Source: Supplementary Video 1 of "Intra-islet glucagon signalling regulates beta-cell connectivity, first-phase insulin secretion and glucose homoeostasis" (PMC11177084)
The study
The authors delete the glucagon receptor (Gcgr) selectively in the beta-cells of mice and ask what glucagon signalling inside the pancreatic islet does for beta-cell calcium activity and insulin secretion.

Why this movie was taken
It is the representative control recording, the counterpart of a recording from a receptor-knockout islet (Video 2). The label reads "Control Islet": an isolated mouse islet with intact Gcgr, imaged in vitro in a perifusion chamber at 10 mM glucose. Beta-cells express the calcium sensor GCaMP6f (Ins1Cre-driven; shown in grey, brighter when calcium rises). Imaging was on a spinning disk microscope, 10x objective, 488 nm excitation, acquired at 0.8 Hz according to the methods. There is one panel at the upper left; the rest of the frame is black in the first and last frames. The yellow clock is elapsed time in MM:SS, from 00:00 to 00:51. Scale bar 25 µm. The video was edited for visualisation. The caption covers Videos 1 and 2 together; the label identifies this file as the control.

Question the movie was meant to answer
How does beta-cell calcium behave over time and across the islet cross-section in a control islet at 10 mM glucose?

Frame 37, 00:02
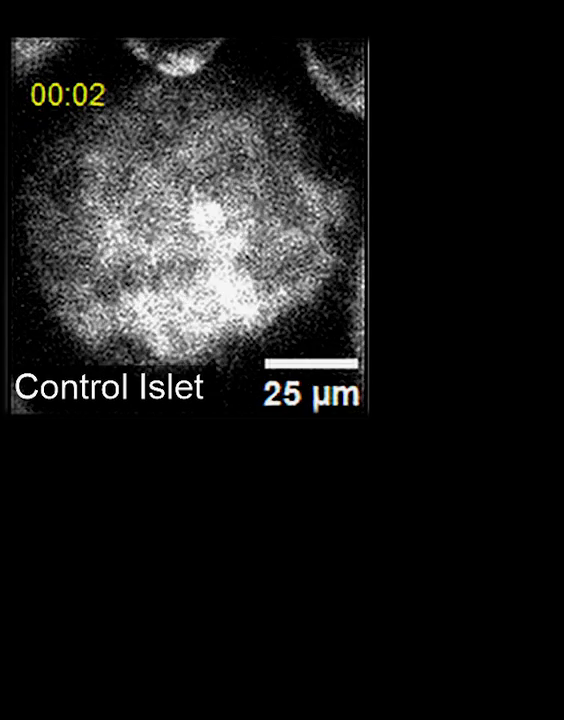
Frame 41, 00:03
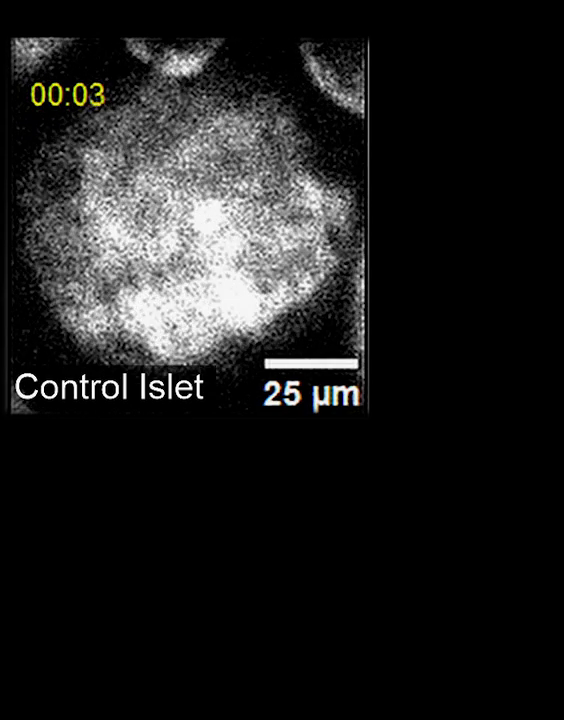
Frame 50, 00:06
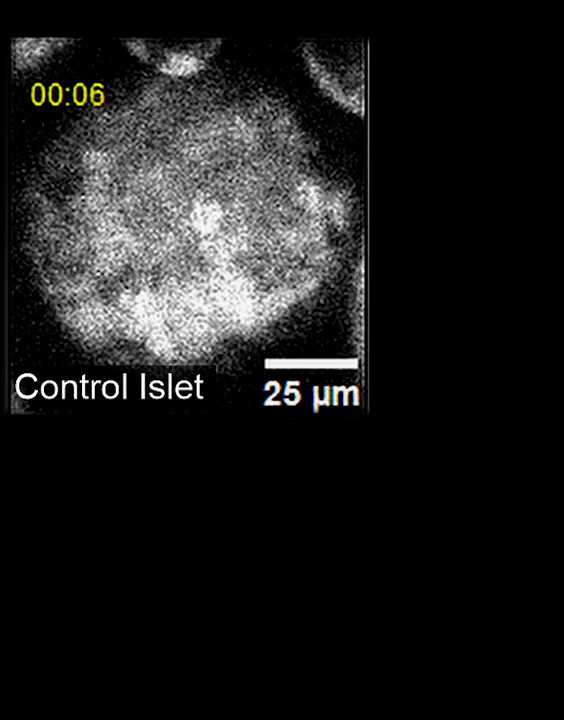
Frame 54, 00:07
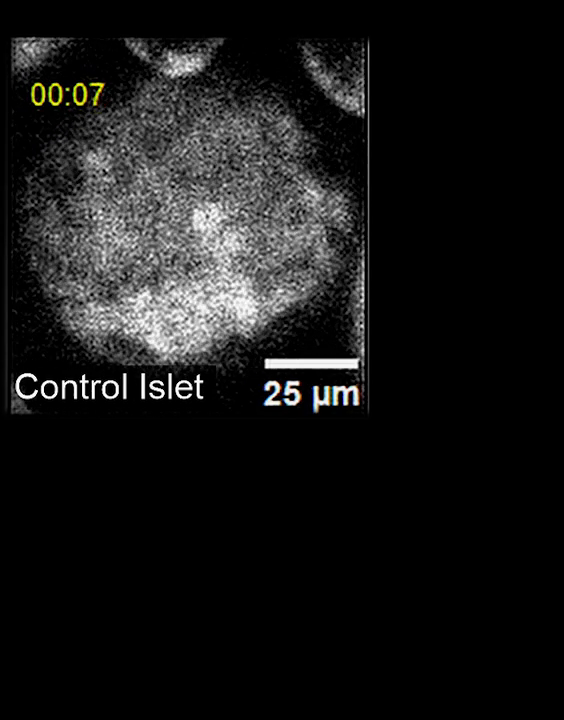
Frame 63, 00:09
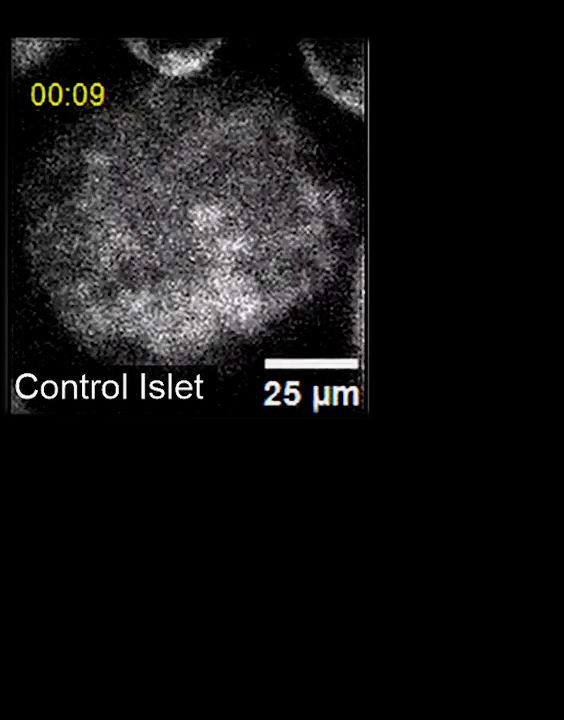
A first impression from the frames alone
The same margin rises first in every pulse whose onset was sampled. Seen: at 00:01, 00:25 and 00:40 GCaMP6f rises at this margin, relative to its own rest, before the opposite edge changes much. At 00:40 the gains are about 30-45% against under 10%. The second pulse was caught too late to tell. Known: coupled islets can have initiating regions, and connexin-36 spreads depolarisation. Inference: this is a stable, more excitable start site, perhaps from local metabolism, KATP density or alpha-cell (glucagon/cAMP) neighbours. The last would be directly relevant to the Gcgr question, but alpha-cells are not labelled here.

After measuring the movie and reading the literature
Islet calcium pulses restart from one region
In one mouse pancreatic islet at 10 mM glucose, four of four calcium pulses rose first around the centre and lower-centre of the imaged section and about a second later at the top and left edges, which fits the known behaviour of islet calcium waves.

Coupled beta-cells pass a calcium rise from neighbour to neighbour, so an islet may start each pulse in the same area. In this one control islet, 4 of 4 pulses keep a similar order, but the early area is not simply the bright margin that the reader named.

The clip holds 44 images about 1.18 s apart. At 00:40 the margin and strip have gained about 31-45% while the opposite top and left flank have gained 1-7%, as reported, and the pulse that the reader set aside agrees. Half-rise maps correlate 0.61-0.76 between pulses.

The decisive test was brightness, because the early area is also the brightest and partly clipped, and clipping alone can mimic a lead. Each block was compared with its own relation to the islet mean during decline. The centre leads in 6 of 6 blocks in every pulse; the top is early in at most 1 of 19 and the left flank in 0 of 10. The middle and right margin lead in 15 to 21 of 22 blocks, but its 6 unsaturated blocks do not lead in pulses 1-3, and the left margin is late in 3 of 4 pulses. The right side is not late in pulse 3, and removing centre-to-rim and brightness trends lowers the agreement to 0.23-0.67 across block sizes. The front direction also shifts between pulses.

So a repeated order in this plane is seen. What sets it is untested. With a 0.3 NA objective and 700 ms exposures, the wave may simply enter the section near its centre, and alpha-cells are unlabelled. No second control islet exists here. In the knockout movie, three events partly share a start area and the fourth starts elsewhere, which one islet per genotype cannot turn into a glucagon effect.

The source paper reports waves, coverage and velocity, and Fig 2A appears to show this islet. Across all its figures and the text read I found no start site. Its velocity is distance over event duration, and the authors say this underestimates speed.

The nearest known result, from slices, is waves repeating in roughly the same direction. Three-dimensional work finds the axis stable in some islets and changing in 57%, and initiators are steadier at higher glucose. This movie adds one islet and four pulses to a known behaviour. It is real in outline, overstated in location, and silent on cause.

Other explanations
1) Saturation or brightness as sole cause, 0.06. For: half-rise time correlates -0.68 to -0.77 with brightness; 45-66% of pixels saturate at peak in the middle margin, right margin and strip; simulated clipping turns a true 0.25 into 0.40 at the brightest level; unsaturated margin blocks lose their lead in 3 of 4 pulses. Against: 4 unsaturated central blocks lead in 4/4 (means 0.15-0.22), and the maps repeat after brightness trends are removed (r 0.25-0.66, 22 px blocks). It may explain much of the margin's apparent lead.
2) Out-of-plane origin that breaks into this section near its centre. A geometry within the ordinary wave; I give it about 0.5. For: interior early area with late top and flanks, low NA. Untested: needs depth.
3) Fixed intrinsic leader cells. The site repeats over 51 s, but cells are not resolved; cannot be separated from rival 2.
4) Alpha-cell neighbourhood, 0.05. Unlabelled; no support in the movie.
5) Focus, drift or lamp change, 0.01. Neighbouring islets do not pulse with this one.
6) Compression or frame hold, 0.02. Frames 71, 101 and 174 have a small decoder refresh; the last held image of each sample was used.

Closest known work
PMC3554663 (opened, passages), nearest: in mouse slices, waves 'spread repeatedly across islets in roughly the same direction over and over again', 92 µm/s, with a median-delay map over six oscillations. Same: repeated start area, comparable speed. Differs: slices, dye, faster imaging.
PMC11820133 (opened, passages): 3D light-sheet imaging, Ins1-Cre GCaMP6s islets; early cells lie at the periphery, the wave axis changes substantially in 57% of 25 islets, and one figure shows a stable axis. Differs: slow oscillations, 3D; here the early area in one plane is interior.
PMC10027448 (opened, passages): initiator role more stable at 12 than 8 mM glucose; this islet is at 10 mM.
PMC11996457 (opened; only the abstract is available): leaders stable for at least seven days in vivo under normoglycaemia.
PMC11177084 (source, opened): coverage and velocity, no origin map found.
Left as new: nothing beyond one more islet.

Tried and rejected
'The same margin rises first': narrowed to a central/lower-central area, since unsaturated margin blocks do not lead in 3 of 4 pulses and the left margin is late in 3 of 4. Brightness or clipping as sole cause: rejected for the centre, not fully for the margin. Pulse 2 untestable: rejected. Leader-first repolarisation: not supported; falling maps agree poorly (r 0.05-0.59). Dropped images: none found.

